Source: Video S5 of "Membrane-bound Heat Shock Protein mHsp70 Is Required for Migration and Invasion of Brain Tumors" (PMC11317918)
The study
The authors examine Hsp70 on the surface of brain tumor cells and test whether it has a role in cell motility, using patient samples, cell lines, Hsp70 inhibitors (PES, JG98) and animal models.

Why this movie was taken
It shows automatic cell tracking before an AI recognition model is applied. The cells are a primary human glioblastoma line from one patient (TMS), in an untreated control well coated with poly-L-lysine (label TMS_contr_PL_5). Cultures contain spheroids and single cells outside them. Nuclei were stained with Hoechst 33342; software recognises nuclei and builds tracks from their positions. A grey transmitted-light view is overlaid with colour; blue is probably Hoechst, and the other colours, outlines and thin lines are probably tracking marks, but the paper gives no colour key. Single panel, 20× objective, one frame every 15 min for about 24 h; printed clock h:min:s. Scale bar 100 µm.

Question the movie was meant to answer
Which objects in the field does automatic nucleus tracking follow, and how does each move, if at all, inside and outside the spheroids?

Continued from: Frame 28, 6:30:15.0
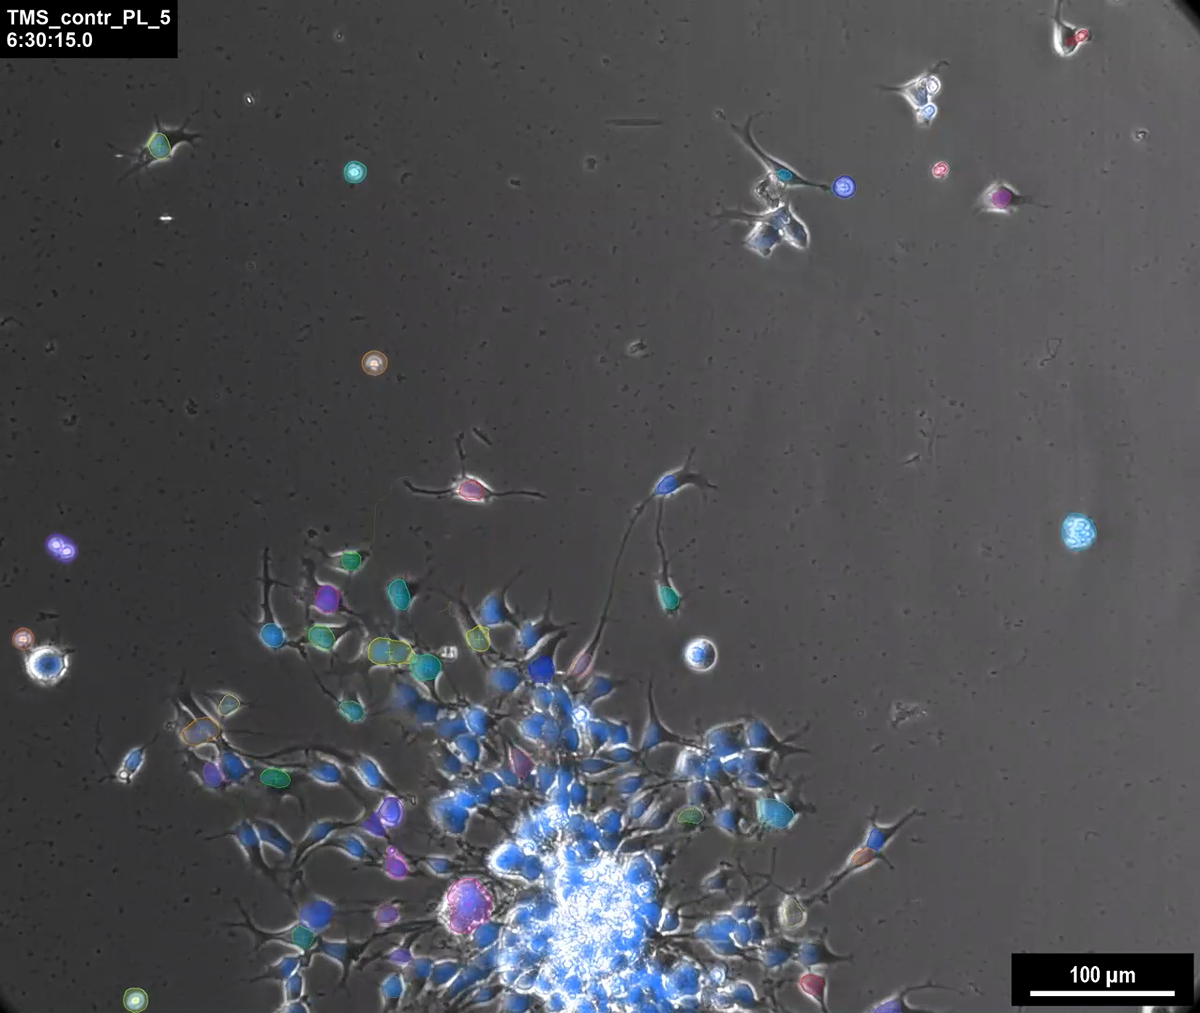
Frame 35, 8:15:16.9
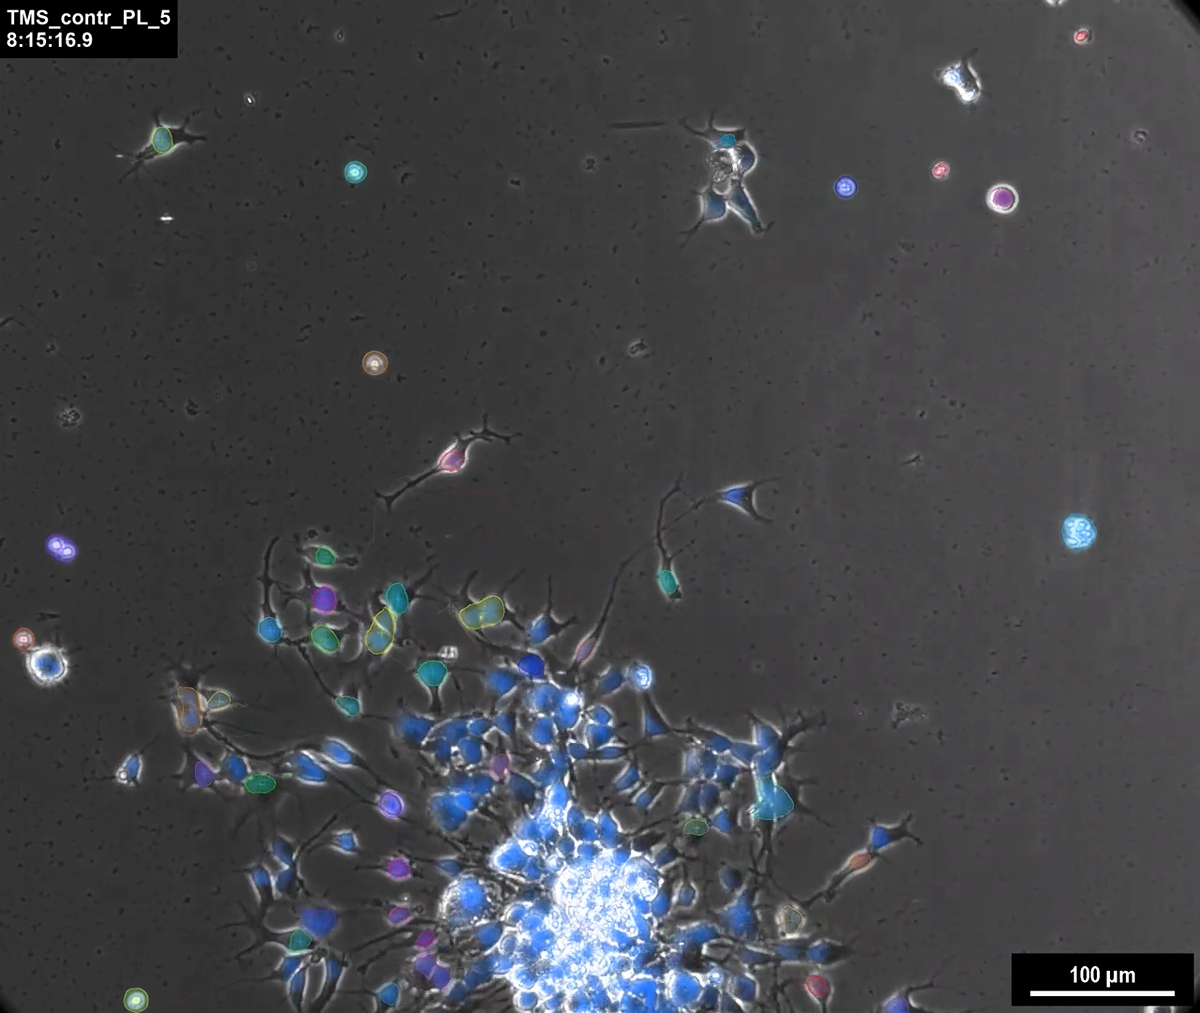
The leader is travelling again, but along the halo's margin rather than outward. Its nucleus moved about 47 µm sideways at a fairly even pace, narrowing to a spindle and then fanning into a triangular front, which fits one dominant front pulling against thin, yielding tethers. The long "rear process" tapers from the outlined halo cell at its base, so it may belong partly or wholly to that cell.

The lone tracked cell did go outward, about 25 µm: it gave up its sideways process, branched its outer one and became bipolar. In the chain, a tracked cell withdrew from a round body and moved about 45 µm; the body stayed still.

The detached rim cell probably died. Between 7:15 and 7:30 it shrank from about 25 to 20 µm across, lost its smooth edge and turned granular; only then was it displaced back to the halo, mostly by 7:45. Other round bodies did not move, so an unseen tether or passive rolling is likelier than crawling.

A distant spread, tracked cell rounded in place by 7:45; mitosis, detachment or death all remain possible. A clump beside the core lost its marking without moving, and a halo outline expanded to two nuclei, creating false displacement.

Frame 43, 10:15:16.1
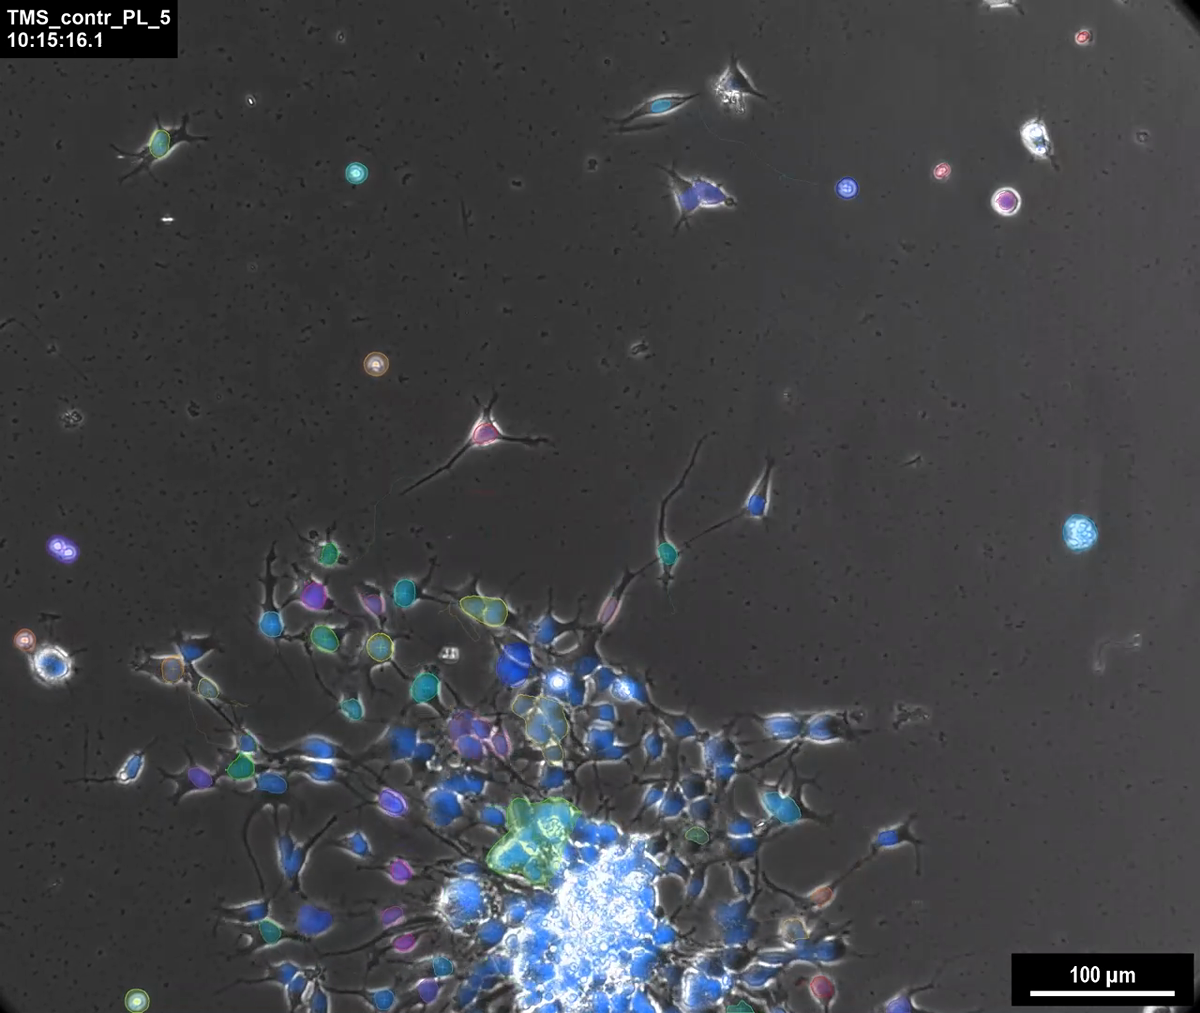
Halo cells are following one another outward while the distant cluster splits apart. The outlined cell at the base of the leader's long process moved about 30 µm along it, supporting that the process was at least partly its own, laid down before the nucleus followed. The leader's tracked neighbour likewise advanced about 20 µm along its process; the leader itself shifted only about 16 µm and narrowed into an outward-facing spindle. The lone tracked cell moved about 28 µm obliquely outward and forked its front.

The distant cluster had separated into two pairs by 9:15, its tracked cell shifting about 50 µm overall, so contacts there are transient. An unoutlined cell travelled about 65 µm, again missed.

The two-nucleus spindle resolved as its outlined nucleus moved about 35 µm inward, favouring two overlapping cells. The granular, probably dead rim cell did not respread: it stayed round, pressed against an elongated halo cell that came to lie partly beneath it. The rounded distant cell has not divided after 2.5 hours, so a prolonged mitosis, arrest or detachment all remain possible.

Large merged outlines beside the core appeared without matching movement, leaving spheroid motility unresolved.

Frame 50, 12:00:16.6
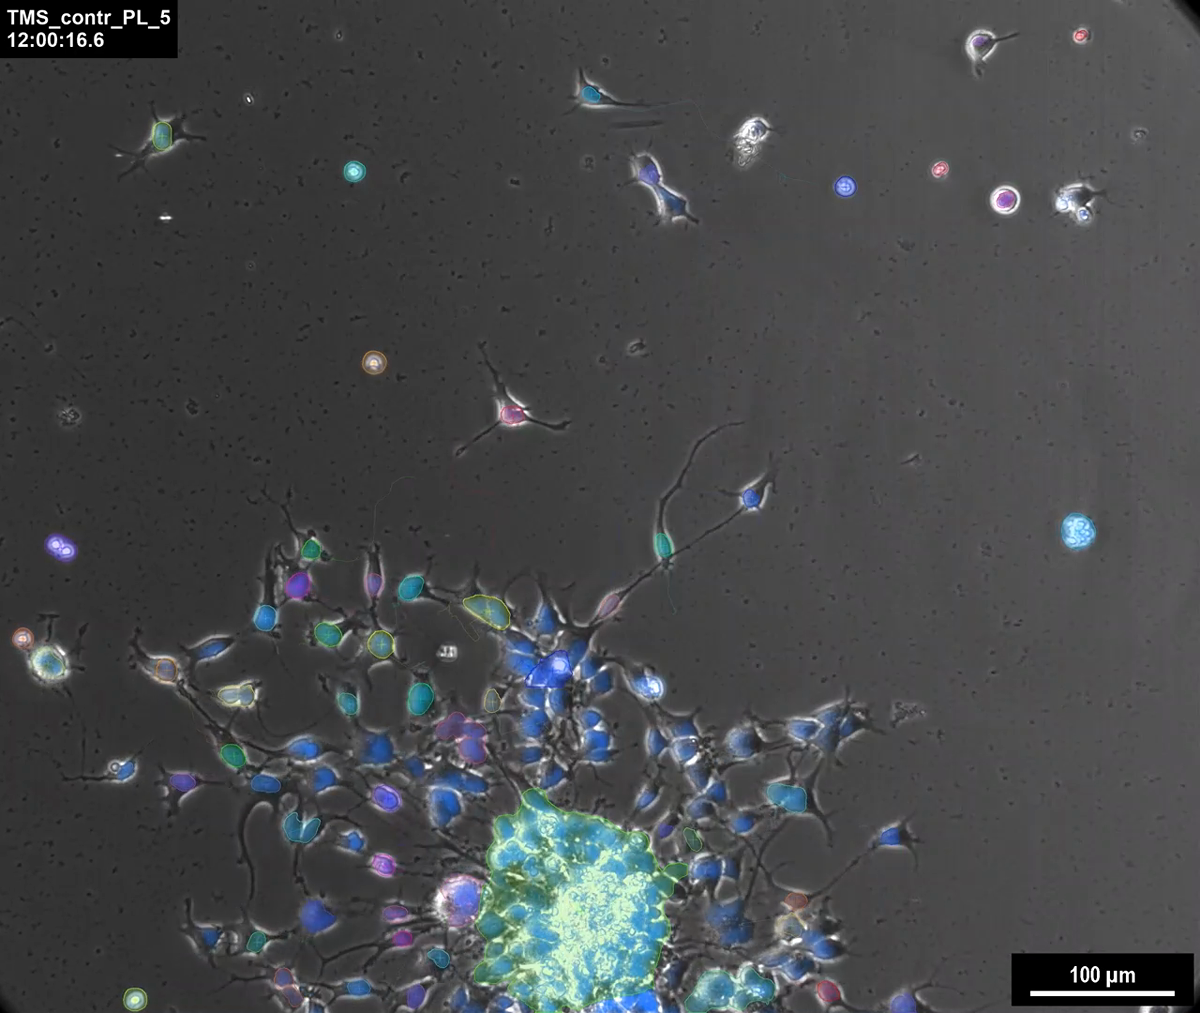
The outward train has paused, but its front processes are still exploring. The tracked neighbour and the cell behind it shifted only about 5 µm. The leader swung about 12 µm back toward the halo by 11:30 and then returned, for a net change of about 5 µm, as expected of a cell still held by its tether. Meanwhile the neighbour's front process gained about 30 µm of reach. Process extension and nuclear advance are thus separable.

The lone tracked cell moved about 24 µm, first sideways, then outward as its long rear process shortened late on. That timing suggests rear adhesions were limiting its advance.

Both distant pairs are separating. One tracked cell travelled about 47 µm from its partner, which became compact while dragging a granular clump that had lain beside the chain since 0:00; the granules are therefore cargo stuck to the cell, not a sign of stress inside it. The other two nuclei slid apart without rounding, so overlapping neighbours are likelier than division. Another cell moved nearly 50 µm without an outline. The rounded tracked cell has not divided.

The core outline expanded by 10:30 to include an adjacent round clump, which later gained its own marking while barely moving. These are reassignments, not spheroid migration.

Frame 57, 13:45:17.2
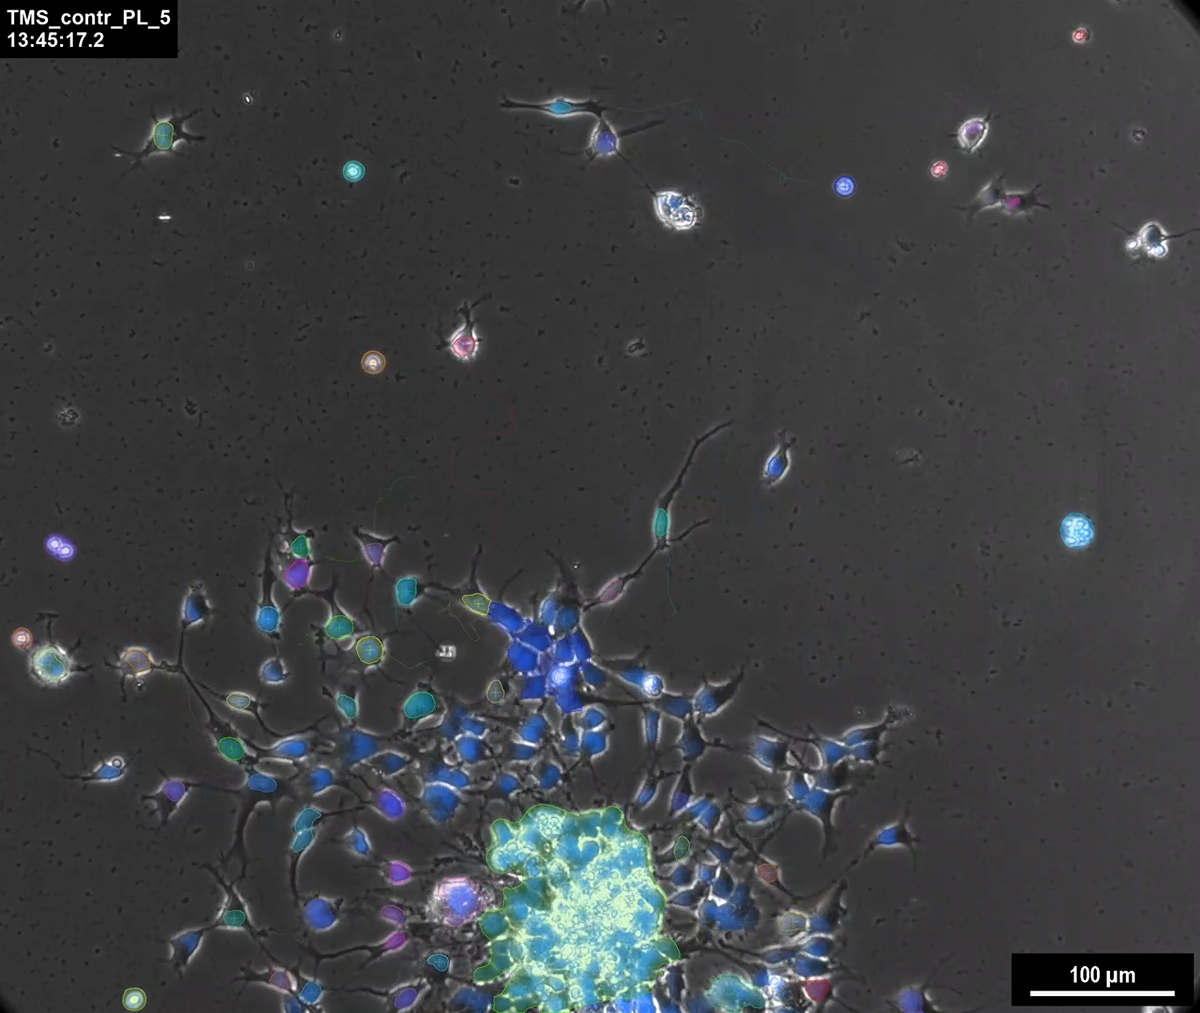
Release of long tethers is now freeing pioneer cells. The leader advanced about 17 µm by 12:45, then stalled while still linked to the train. The link parted by 13:30, and the leader became a compact spindle and moved another 10 µm or so. The remaining process recoiled toward the base cell, supporting that this part belonged to it. Meanwhile the tracked neighbour's nucleus slid about 15 µm toward a nearly fixed front tip. The lone tracked cell shed its side process, then its rear one, travelling about 59 µm outward.

The long-rounded distant cell divided: at 13:00 it was two touching round bodies, each with its own Hoechst-stained nucleus, and by 13:30 both had spread, still joined. Rounding had lasted about five hours, so mitosis was probably delayed before the chromosomes separated; strong illumination is known to prolong mitosis in other human cells (PMC10620154), but the cause here is a guess. The tracking mark stayed with one daughter.

The cell carrying the granular clump travelled about 75 µm and joined a neighbour in a compact group.

A growing merged nuclear mask in the halo, and another outline shrinking to one nucleus, reflect recognition changes, not migration.

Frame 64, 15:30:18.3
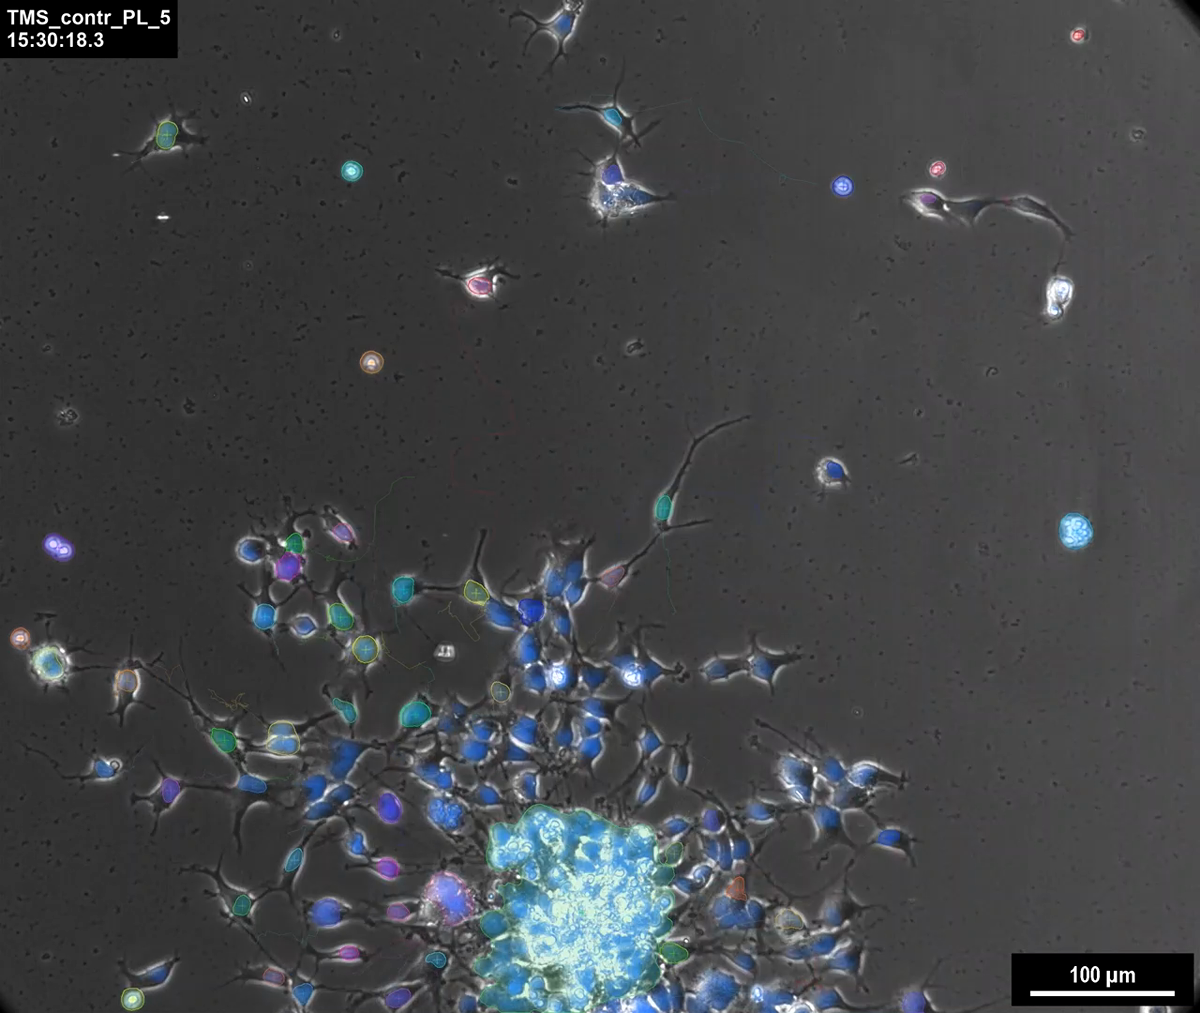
The freed leader shows that long processes are not needed for movement: without its tether it went about 25 µm outward by 14:30, then sideways, and after 15:00 curved back toward the halo, ending about 40 µm from its start while shortening from a spindle to a round, almost process-free body. Losing its front may have cost it a fixed direction, if it is not detaching. The cells of its former train barely moved; the tracked neighbour advanced only about 10 µm, still tethered.

The lone tracked cell travelled about 42 µm outward, veering late toward a newly extended process, as expected if the dominant protrusion steers the nucleus.

Far away, the two daughter cells elongated in opposite directions while a thin bridge still joined them, and a compact tracked cell attached to one end at about 14:30, making a chain about 115 µm long. The mark on one daughter shrank onto the bridge, so tracking lost that cell after division. A bright compact clump moved steadily for about 75 µm without an outline. The cell carrying the granular clump elongated, met its neighbour and respread with ruffled edges.

Near the core, a cell patch swelled into several spherical lobes by 14:45; blebbing is likely.

The large halo mask shrank to about one nucleus, and another outline merged two cells that came together. Round bodies stayed still.

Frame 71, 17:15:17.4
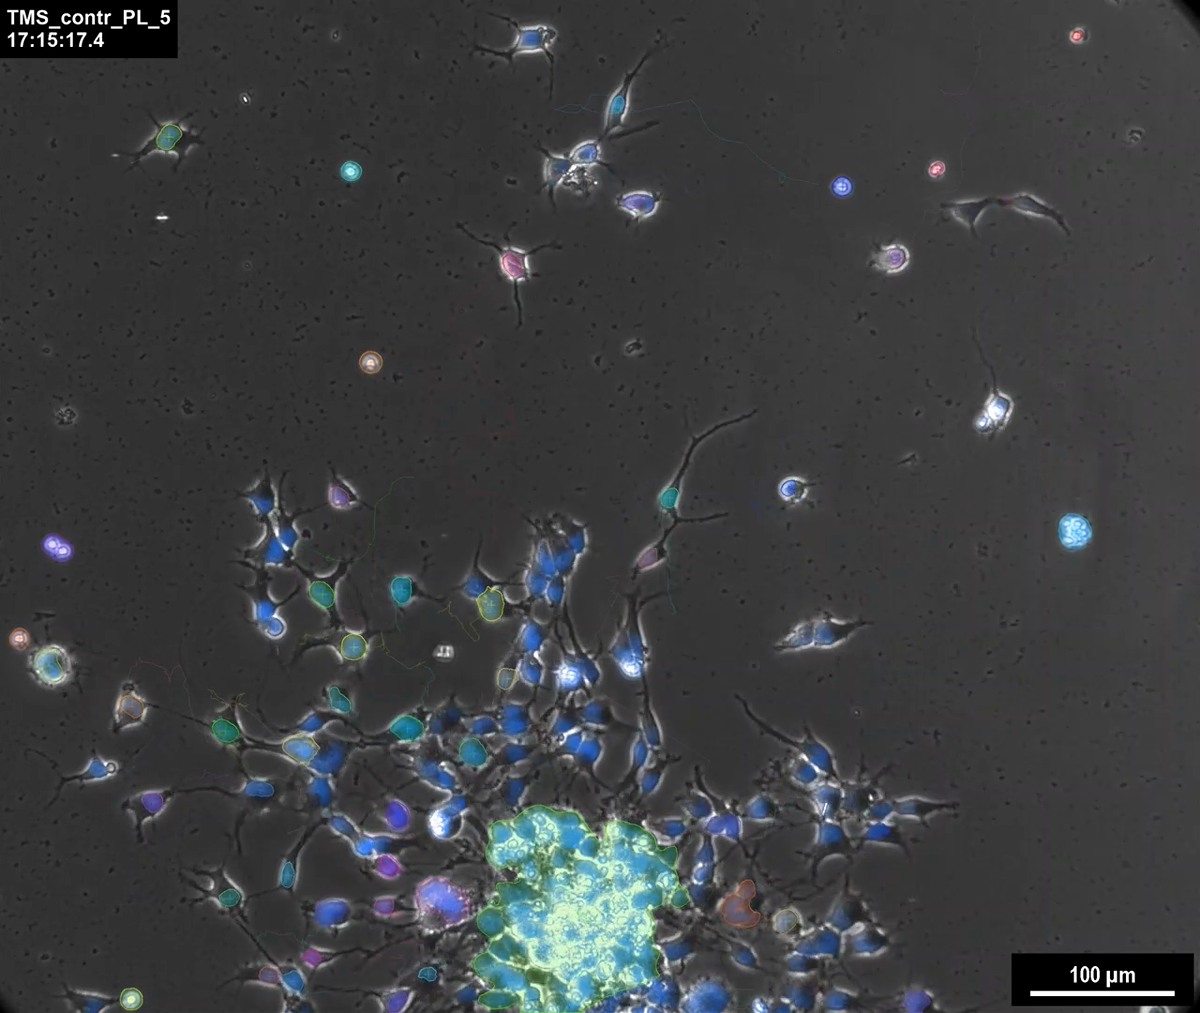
Contact with another cell appears to have turned the leader back. Still nearly process-free, it travelled about 55 µm toward its former train and met the tracked neighbour's side process by 16:45. It briefly became spindle-shaped, then retreated about 24 µm and rounded. This resembles contact inhibition of locomotion, though one encounter cannot prove it, and shows that rounding had not stopped migration. The base cell advanced about 29 µm while the tracked neighbour moved only about 10, shortening the train.

The lone tracked cell moved about 27 µm, then paused and grew a long new process, becoming multipolar. A bright distant clump travelled steadily for about 90 µm, and a pair left the halo; neither is outlined. The compact cell left the chain formed with the two daughters and kept moving, while the daughters stayed joined.

Beside the core, the lobed cell is probably dying rather than dividing: its lobes gave way by 16:00–16:30 to a single body with a clear blister on one side and granular, bright contents on the other, and no daughters formed.

Halo outlines vanished where cells packed together, and another outline near the core enlarged to merge nuclei, so identities are lost in contact. Isolated round bodies stayed still.

